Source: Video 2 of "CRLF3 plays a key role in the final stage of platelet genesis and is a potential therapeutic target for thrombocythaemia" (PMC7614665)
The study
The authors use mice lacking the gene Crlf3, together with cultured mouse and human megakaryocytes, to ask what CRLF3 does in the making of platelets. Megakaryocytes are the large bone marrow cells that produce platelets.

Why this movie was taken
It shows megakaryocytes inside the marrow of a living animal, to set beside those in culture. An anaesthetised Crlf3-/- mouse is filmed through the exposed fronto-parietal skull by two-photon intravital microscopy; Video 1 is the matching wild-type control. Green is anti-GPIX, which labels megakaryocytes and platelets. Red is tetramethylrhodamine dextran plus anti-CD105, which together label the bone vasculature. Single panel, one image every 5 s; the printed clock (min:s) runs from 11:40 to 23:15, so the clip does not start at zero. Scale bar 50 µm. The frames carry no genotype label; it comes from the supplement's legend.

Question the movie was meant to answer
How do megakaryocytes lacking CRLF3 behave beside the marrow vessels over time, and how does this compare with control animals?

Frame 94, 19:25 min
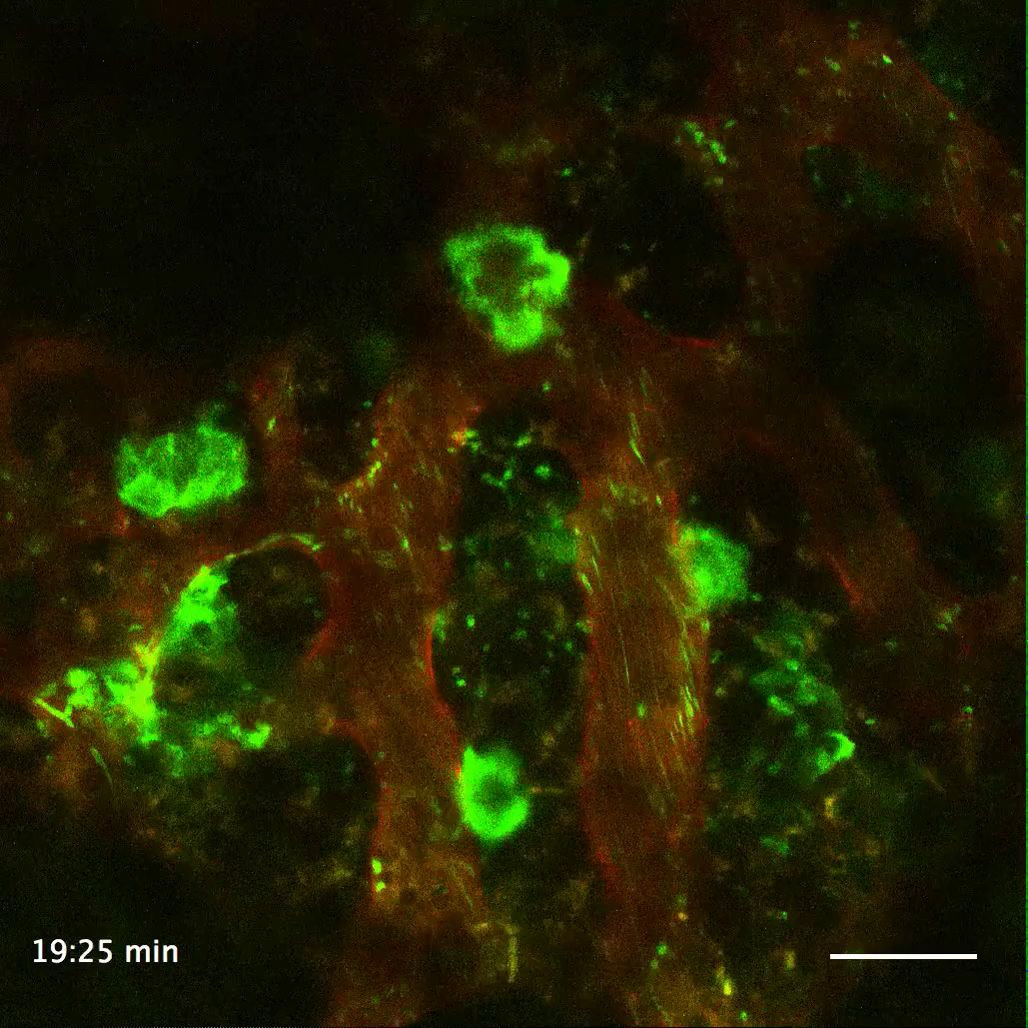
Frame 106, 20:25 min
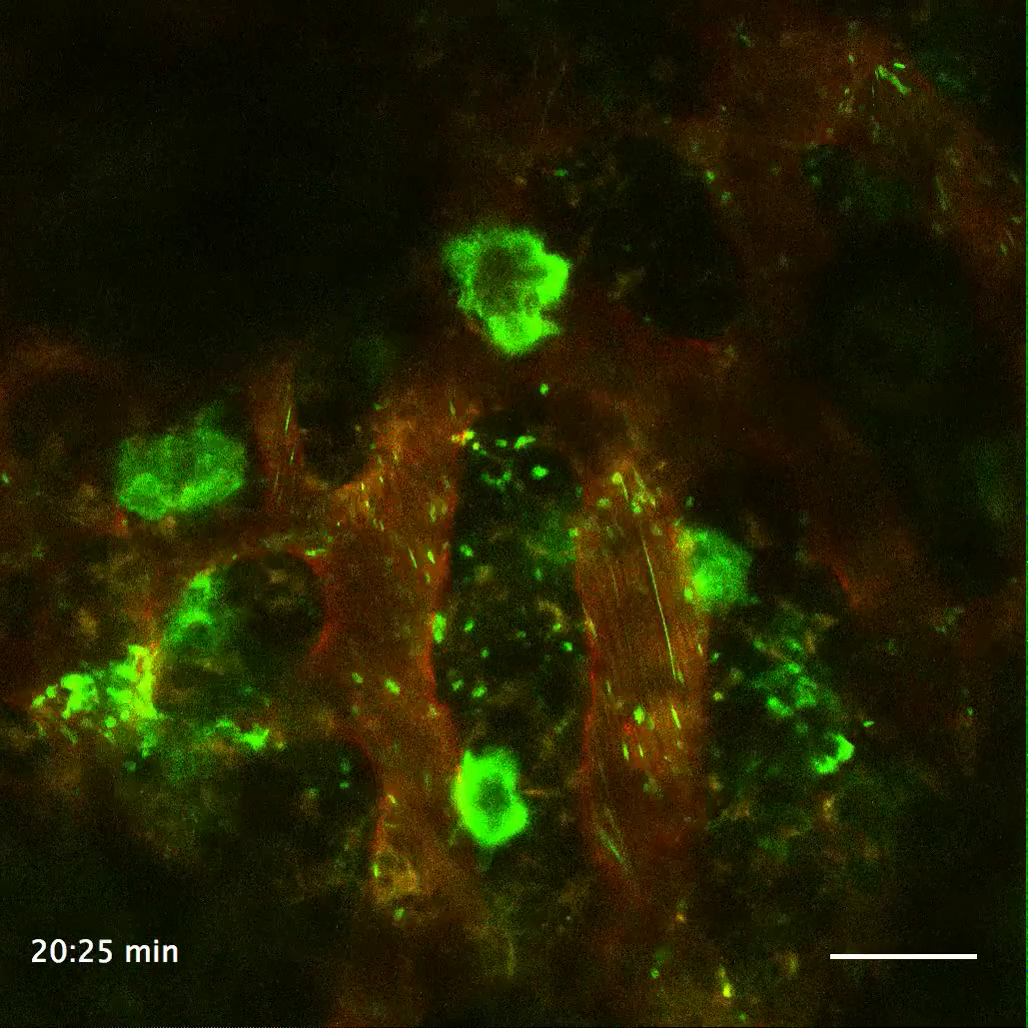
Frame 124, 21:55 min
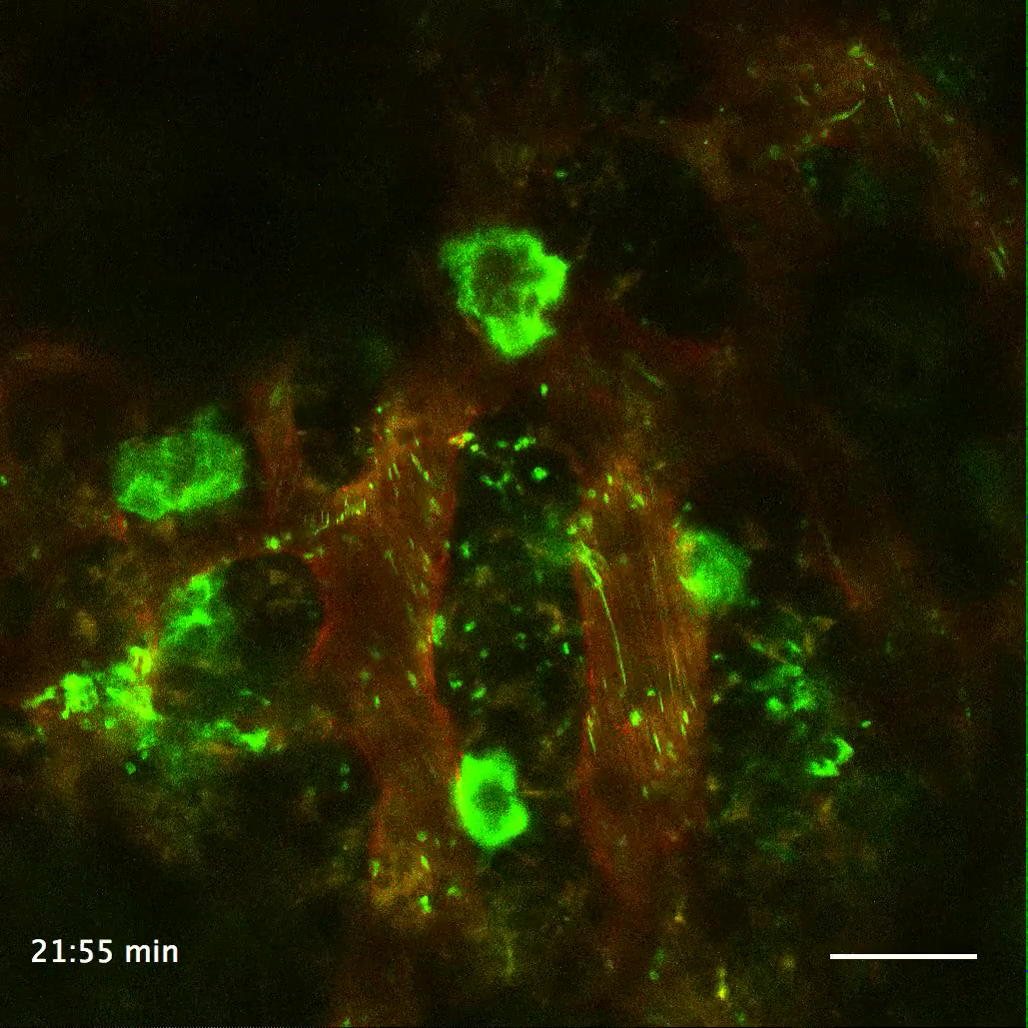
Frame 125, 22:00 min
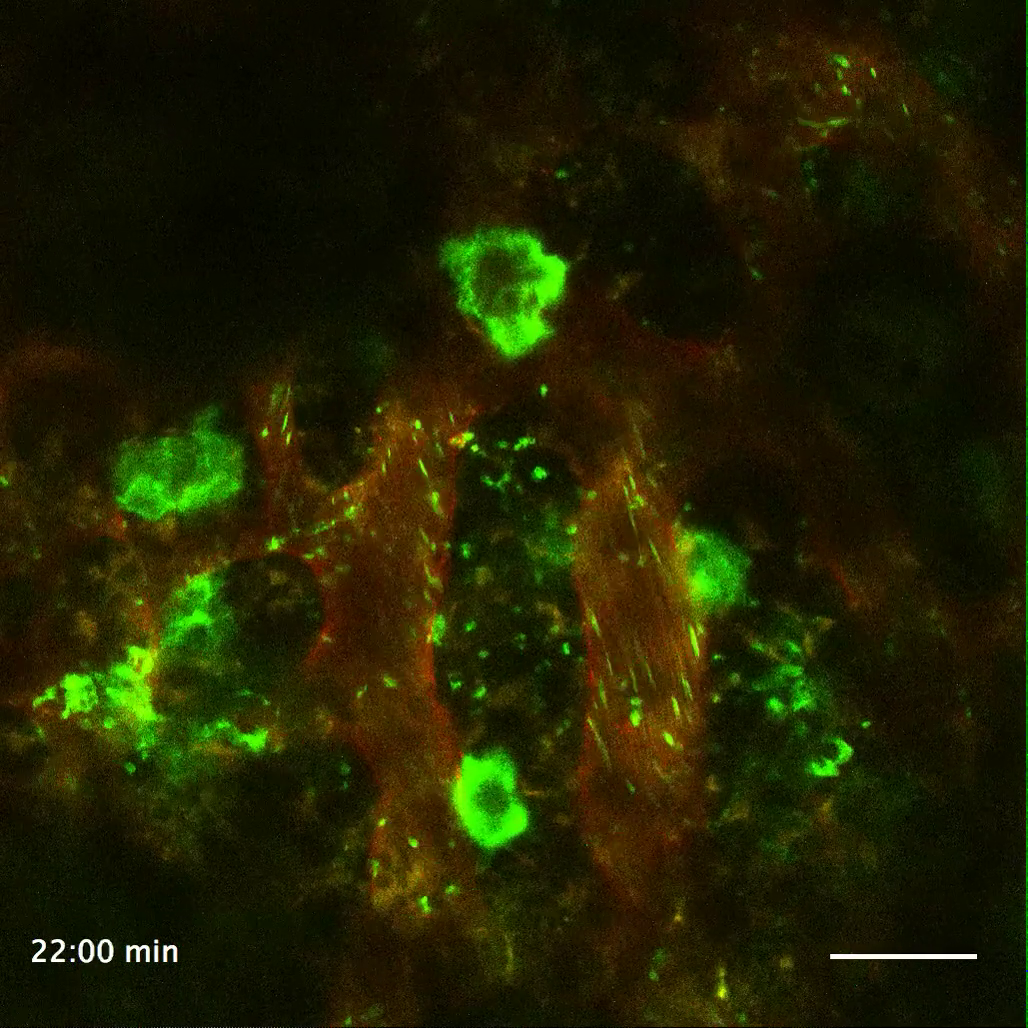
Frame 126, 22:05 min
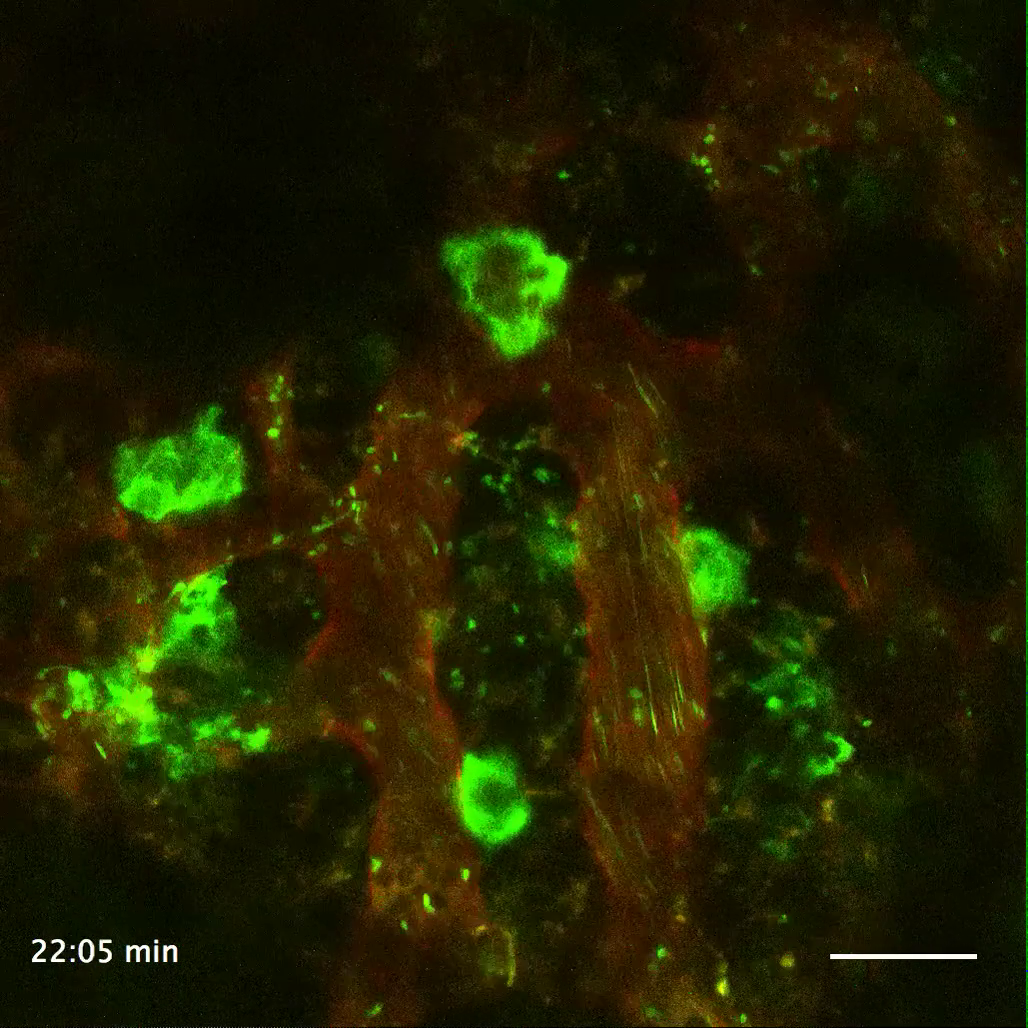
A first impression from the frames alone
A probable proplatelet creeps outward while its inner part thins, so attachment and separation come apart. Seen: a strand on the same path as in frames 1-29 returns at frame 94, leaves the wall, crosses the branch mouth and reaches about 60 µm by 22:35. Its swellings move outward at roughly 10 µm per minute, while platelets in the lumen are replaced between 5 s frames. The part nearest the cell becomes very faint as the outer part stays beaded. Inference: this could be a proplatelet stretched onto a very thin stalk, a detached proplatelet still sliding along the wall, or platelets crawling in file. If it is a stalk that thins for minutes without parting, the slow step is the final separation, which is relevant to what CRLF3 does.

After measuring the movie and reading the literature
Beaded platelet thread slides along vessel wall
In the bone marrow of one living Crlf3-deficient mouse, one beaded thread that had lain almost still beside a platelet-producing cell moved its far end about 30 µm along the vessel wall while the part near the cell faded, which looks like the ordinary release of a platelet precursor, and the normal mouse's movie shows related events.

A green beaded thread runs from the tip of the left megakaryocyte along the wall of a side branch. This concerns 1 thread in 1 Crlf3-/- animal, in one optical plane. In frames 1-29 its beads barely move, apart from one drifting at about 2 µm/min. It is lost from view when the focus changes (frames 37-92) and is back on the same path at frame 94.

What follows is real motion. In tissue-registered median images the outer end goes from 38 µm from the cell tip (frames 94-105) to 46, 56, 67 and then 72 µm, and the late values survive a threshold sweep. The stretch from 46 to 56 µm lies in one focal block. Clean bead tracks give 7-8 µm/min and the edge 13-14, around the reader's 10; many other tracks are slow or still.

The inner part fades, and begins to do so without a focal step: the 8-20 µm signal drops threefold over frames 94-105 while a wall bead does not dim. Loss after frame 126 coincides with a focal change and is not evidence.

Whether the thread is still attached is untested. A stack or membrane reporter would be needed. I first thought the gap behind it was clean; the check went partly against that. The inner 9-19 µm keeps a ridge of 6-9 units through frame 125 against 2-4 for one bare wall stretch, and at low threshold the thread is unbroken in frames 110-118; the inner edge shifts with threshold. So a fragment that has let go or nearly so is my best reading (45%), a thin surviving stalk is a serious rival (30%), and a file of platelets is possible (20%). The claim that separation is the slow step is inference only.

The wild-type movie argues against tying this to genotype. There, 1 thread lets go at its upstream end and its edge crosses about 36 µm in roughly 20-25 s, and 1 protrusion extends a bulb on a thin stalk. I did not count all threads, so a difference in rate is not excluded.

The paper says protrusions in the two videos look alike and places the defect later, in splitting of circulating preplatelets. Figs 1 and 2 and Supplemental Fig. 2 show cultured cells or blood, no intravital panel. Release of long proplatelets in skull marrow has been filmed before with the same approach, and wall anchorage and detached threads are described. An accurate observation of an ordinary event.

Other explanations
1. Proplatelet still joined by a very thin stalk (first reader's preferred use). About 30%. For: residual inner ridge 6.4-9.2 against 2.4-4.3 for bare wall through frame 125; stalk and bulb plainly visible in 1 wild-type protrusion. Against: 19-27 µm falls to bare-wall level after frame 128, though confounded by focus; the control wall is one nearby stretch, and the residual path also has red wall signal, so bleed-through is possible.
2. Platelets or fragments moving in file along the wall. About 20%. For: bead speeds differ; lumps join from behind; the inner line is weak. Against: a continuous line joins beads in median images, frames 107-121 and 127-140.
3. Focus or stage change only. About 5%. For: jumps at 106 and 126-128 coincide with part of the inner loss. Against: outer advance and early inner fading occur inside single focal blocks.
4. Effect of CRLF3 loss on separation: not testable with 1 thread in 1 animal; the wild type shows related events.

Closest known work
Nearest: PMC5481742 (opened, passages). Skull two-photon intravital imaging with the same exposure; wild-type megakaryocytes eventually release long proplatelets into the sinusoid, and RhoA-/- cells release very large fragments. What is left here is only a kymograph of one thread before and after it moves.
PMC6211653 (opened, passages): protrusions extend and retract over 20 min, are anchored to endothelium, detach by an unclear mechanism; 72% of free structures are proplatelets. Differs: mainly large protrusions, electron microscopy.
PMC10572188 (opened, passages): embryonic intravital imaging scoring bud and proplatelet release. Differs: embryo.
PMC11186502 (opened, passages): centrosomes before proplatelet formation; no matching measurement in passages read.
PMC7614665 (source, opened).

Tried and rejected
Whole-frame registration was biased to zero by the fixed clock and scale bar; replaced by tissue crops. Profile cross-correlation speed was unstable (up to 36.7 µm/min) in frames 94-105 and often only 1-3 µm/min elsewhere; not used as support. Automatic bead linking mixed still and moving beads. Inner fading after frame 126 is confounded by focus. My first reading of fixed-length translation failed a threshold sweep and is withdrawn. Wild-type kymograph thresholds include passing platelets, so those events rest on direct viewing.

